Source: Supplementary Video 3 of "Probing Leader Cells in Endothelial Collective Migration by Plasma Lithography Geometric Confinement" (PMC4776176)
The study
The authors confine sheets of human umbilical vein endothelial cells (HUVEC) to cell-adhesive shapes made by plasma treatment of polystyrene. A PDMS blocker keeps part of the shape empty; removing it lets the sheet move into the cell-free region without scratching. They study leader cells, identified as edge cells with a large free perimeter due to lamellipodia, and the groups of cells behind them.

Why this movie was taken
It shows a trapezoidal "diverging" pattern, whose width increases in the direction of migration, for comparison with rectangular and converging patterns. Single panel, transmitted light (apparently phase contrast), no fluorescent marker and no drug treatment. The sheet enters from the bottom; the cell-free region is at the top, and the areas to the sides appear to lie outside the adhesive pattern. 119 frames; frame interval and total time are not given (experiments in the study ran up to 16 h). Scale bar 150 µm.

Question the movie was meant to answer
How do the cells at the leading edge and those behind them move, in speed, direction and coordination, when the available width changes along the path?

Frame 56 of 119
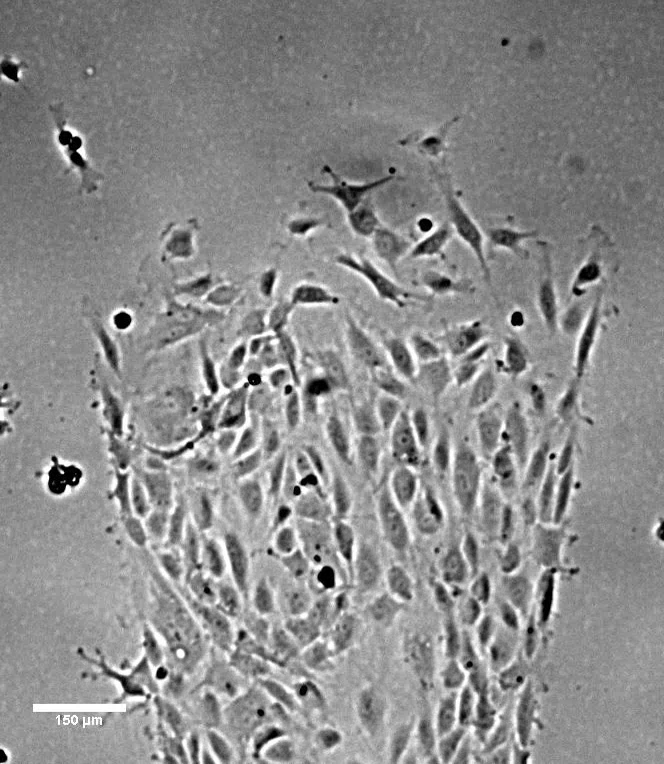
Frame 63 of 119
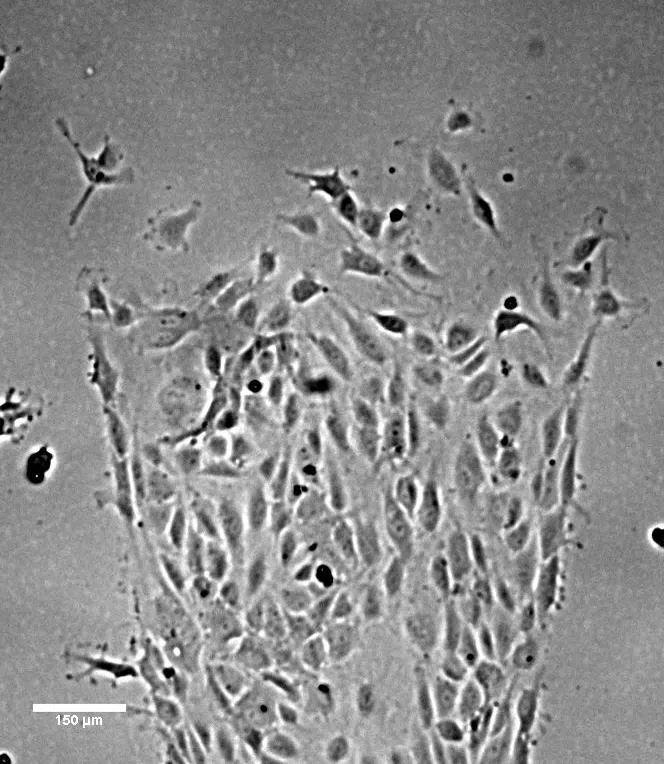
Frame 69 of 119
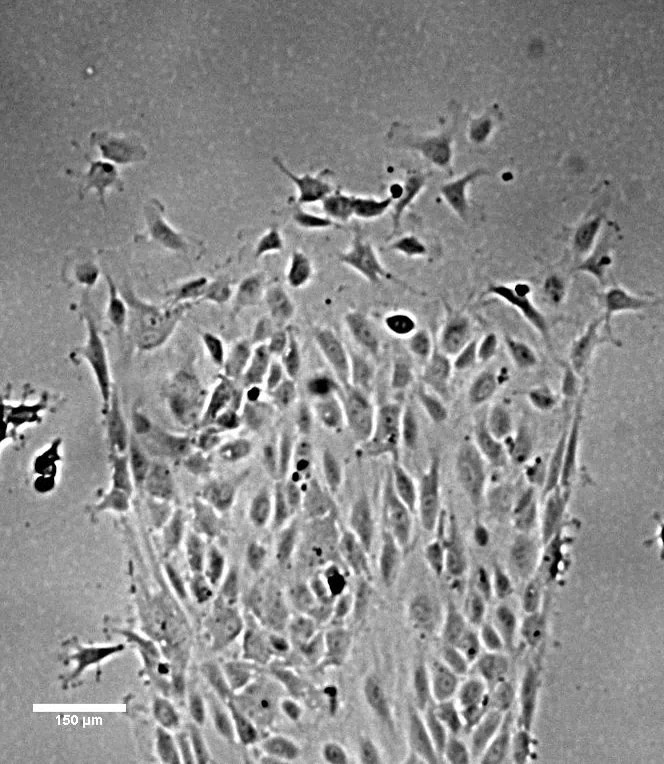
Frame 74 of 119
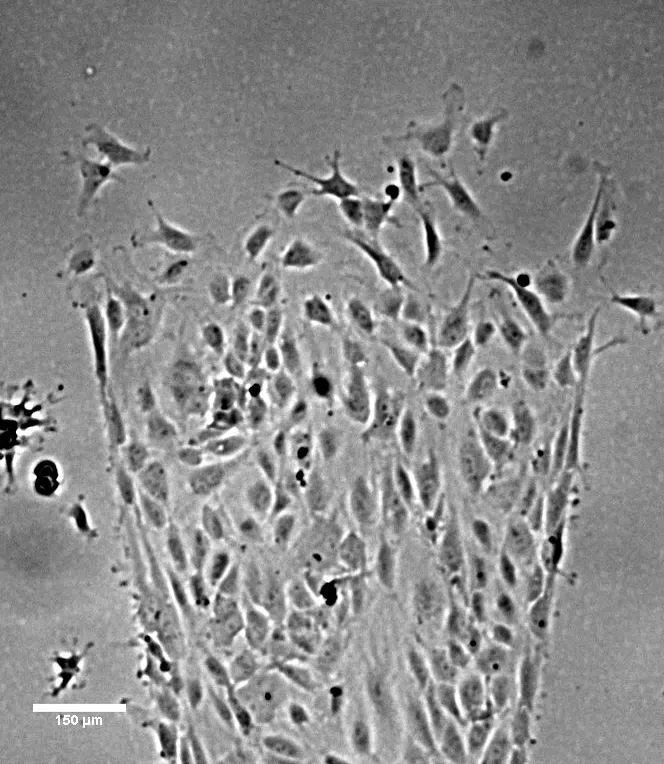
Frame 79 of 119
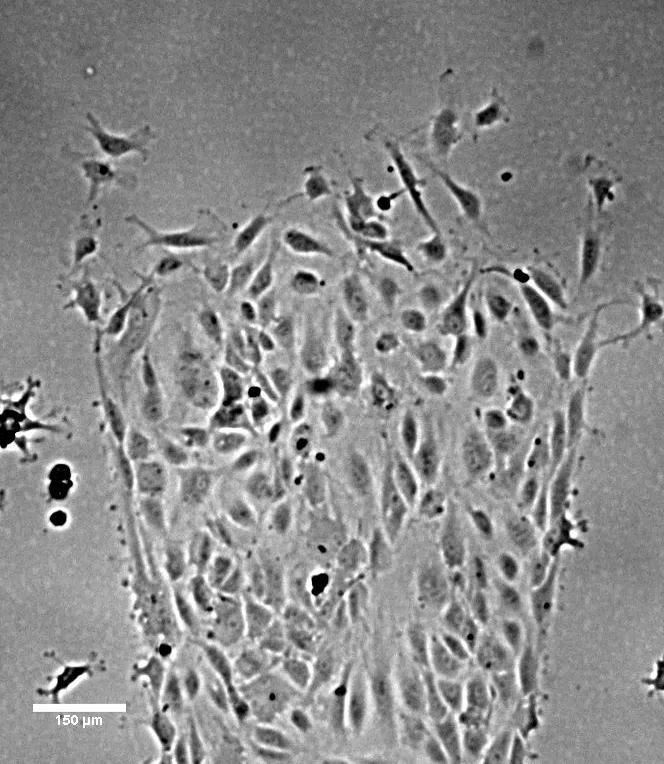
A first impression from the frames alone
The mid-front unit seems to pick up a previously fixed round body as it stalls, then carry the body with it. Seen: a round, bright-rimmed body stays at one spot on the empty pattern from frame 1 to about 56. When the mid-front cells reach it, a dark body starts moving with them, sideways by about frames 58 to 63 and then forward with the unit to frame 119. The unit lost its lead near frame 56 and later became a tight cluster holding several dark bodies. Known: endothelial cells can bind and engulf apoptotic bodies. Inference: capturing or engulfing debris may divert adhesion and actin from the lamellipodium and end a cell's leadership. The timing suggests this but does not prove it.

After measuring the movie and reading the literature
Vessel-lining cells carry along a dead-looking round body
A round, probably dead cell that lay still for 56 frames was picked up by an advancing vessel-lining cell, pulled about by several cells and carried forward without shrinking, but the leader cell beside it had already slowed before any cell touched it.

A test of whether loads slow front cells in general is missing: too few carriers were followed, by hand, and they disagree. What can be settled is narrower.

The round body is one object throughout. It moves about 0.1 px per frame until frame 55, then a median of 3 px per frame once cells touch it, ending about 160 um away. Field drift is about 4 px, and the bright-rimmed body that appears to the right at frame 59 is separate.

The cell that takes it is not in the mid-front column. It comes from below right and touches the body at frames 56-57. The column's rear cell joins at about 61-66, and other cells later pull the body forward and back. Its area and halo stay constant for 60 frames, so no engulfment is seen, though it cannot be excluded.

The leader's stall came first, in the one leader there is to test. It advanced 4.5 px per frame until frame 44, 1.8 until 52 and 0.3 until 60; the best breakpoint is 47, with 44-50 nearly as good and 56 much worse. Automatic forward tracking agrees. So this body did not start the stall. The cause is untested: stretching between two protrusions, a small spot touched by one of them, or ordinary fluctuation.

Some measurements go the other way. The leader fell back at about 78-80, after the column had held the body. The captor's forward progress dropped at 56-62 before recovering. Another carried body hardly advanced at 78-90, and a carrier in Supplementary Video 4 slowed. A later slowing by load therefore stays possible.

Three of four still bodies that a cell reached moved on contact, two in this movie and one in Video 4; a small spot did not. Two of the three were kept as cargo. The one in Video 4 lost its halo for a time, so it may have been taken in.

The source paper does not mention bodies or debris in the text read or searched, nor in Figures 2, 4 and 5. It does report slowing and speed fluctuation in diverging patterns. The nearest opened paper shows amoebae carrying beads that lie still until touched; monolayers are known to push away large particles and astrocytes to gather corpses. This is a new case of a known kind, from one fully followed body.

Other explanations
1. Capture ends leadership (first reader). Against: slowing began about 9 frames before contact, capture was by another cell, and the leader edged forward again at 60-66 as the column first touched the body (y 197 to 188). For: the leader fell back to about y=200-205 at 78-80, just after the column held the body; the later compact cluster advances little; the slowed carriers listed above. Start of stall about 5%; some later slowing by load about 25%, untested.
2. Engulfment. Against, for this body: constant area and halo over about 60 frames. For: Video 4 body B loses its bright halo and lies within the cell outline at frames 36-40, so some bodies may be taken in; full enclosure cannot be excluded in transmitted light. About 15% for this body.
3. A different body replaces the fixed one. Against: continuous track, same area. About 1%.
4. Drift or medium flow moves it. Against: 4 px drift and a nearby spot still at 54-80. About 1% here. In Video 4, body A moved some 80 px ahead of the visible cell body, so contact there is not seen and that case does not count as carrying until about frame 56.
5. The leader's stall comes from the small spot its protrusion meets. The spot reaches its final place at about frame 50, after slowing began. About 10%.
6. Stretching between left and right protrusions at 50-60, or ordinary speed fluctuation. Both possible; not separated by any test.

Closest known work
Nearest: PMC6364505 (opened). Dictyostelium cells pick up 10-20 um beads by unspecific adhesion; beads lie still until touched, then are carried at 4 against 5.5 um/min for unloaded cells; groups of cells move larger objects. Same: still until contact, then carried. Differs: amoebae and inert beads.
PMC5691206 (opened): a spreading monolayer internalises small particles, pushes away those above about 5 um and clears debris. Differs: the large ones are pushed away, not carried along.
PMC3312890 (opened): astrocytes in a scratch culture gather and engulf dead cells; a neuron can pull a corpse towards itself. Differs: cell type, engulfment shown.
PMC9127206 and PMC13522565: search abstracts only.
Left as new: only that this is seen at an endothelial front with a body of near cell size, changing hands; n = 1 body.

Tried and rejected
Backward template tracking of the leader drifted onto background before about frame 44, so earlier positions are by eye. Front height by column window is noisy, though the mid window also slows from about frame 41. The automatic linker returned the main body as one track but no usable case in Videos 1 and 2. Tracking of Video 4 body B was lost after frame 45 and continued by eye. My earlier wording that carriers elsewhere keep advancing, and that the captor was not slowed, was too broad and is withdrawn. The (510,300) body was already moving before frame 62, so it is not counted as a pick-up. Missing test: speed of loaded against unloaded front cells with many cells tracked; not run.

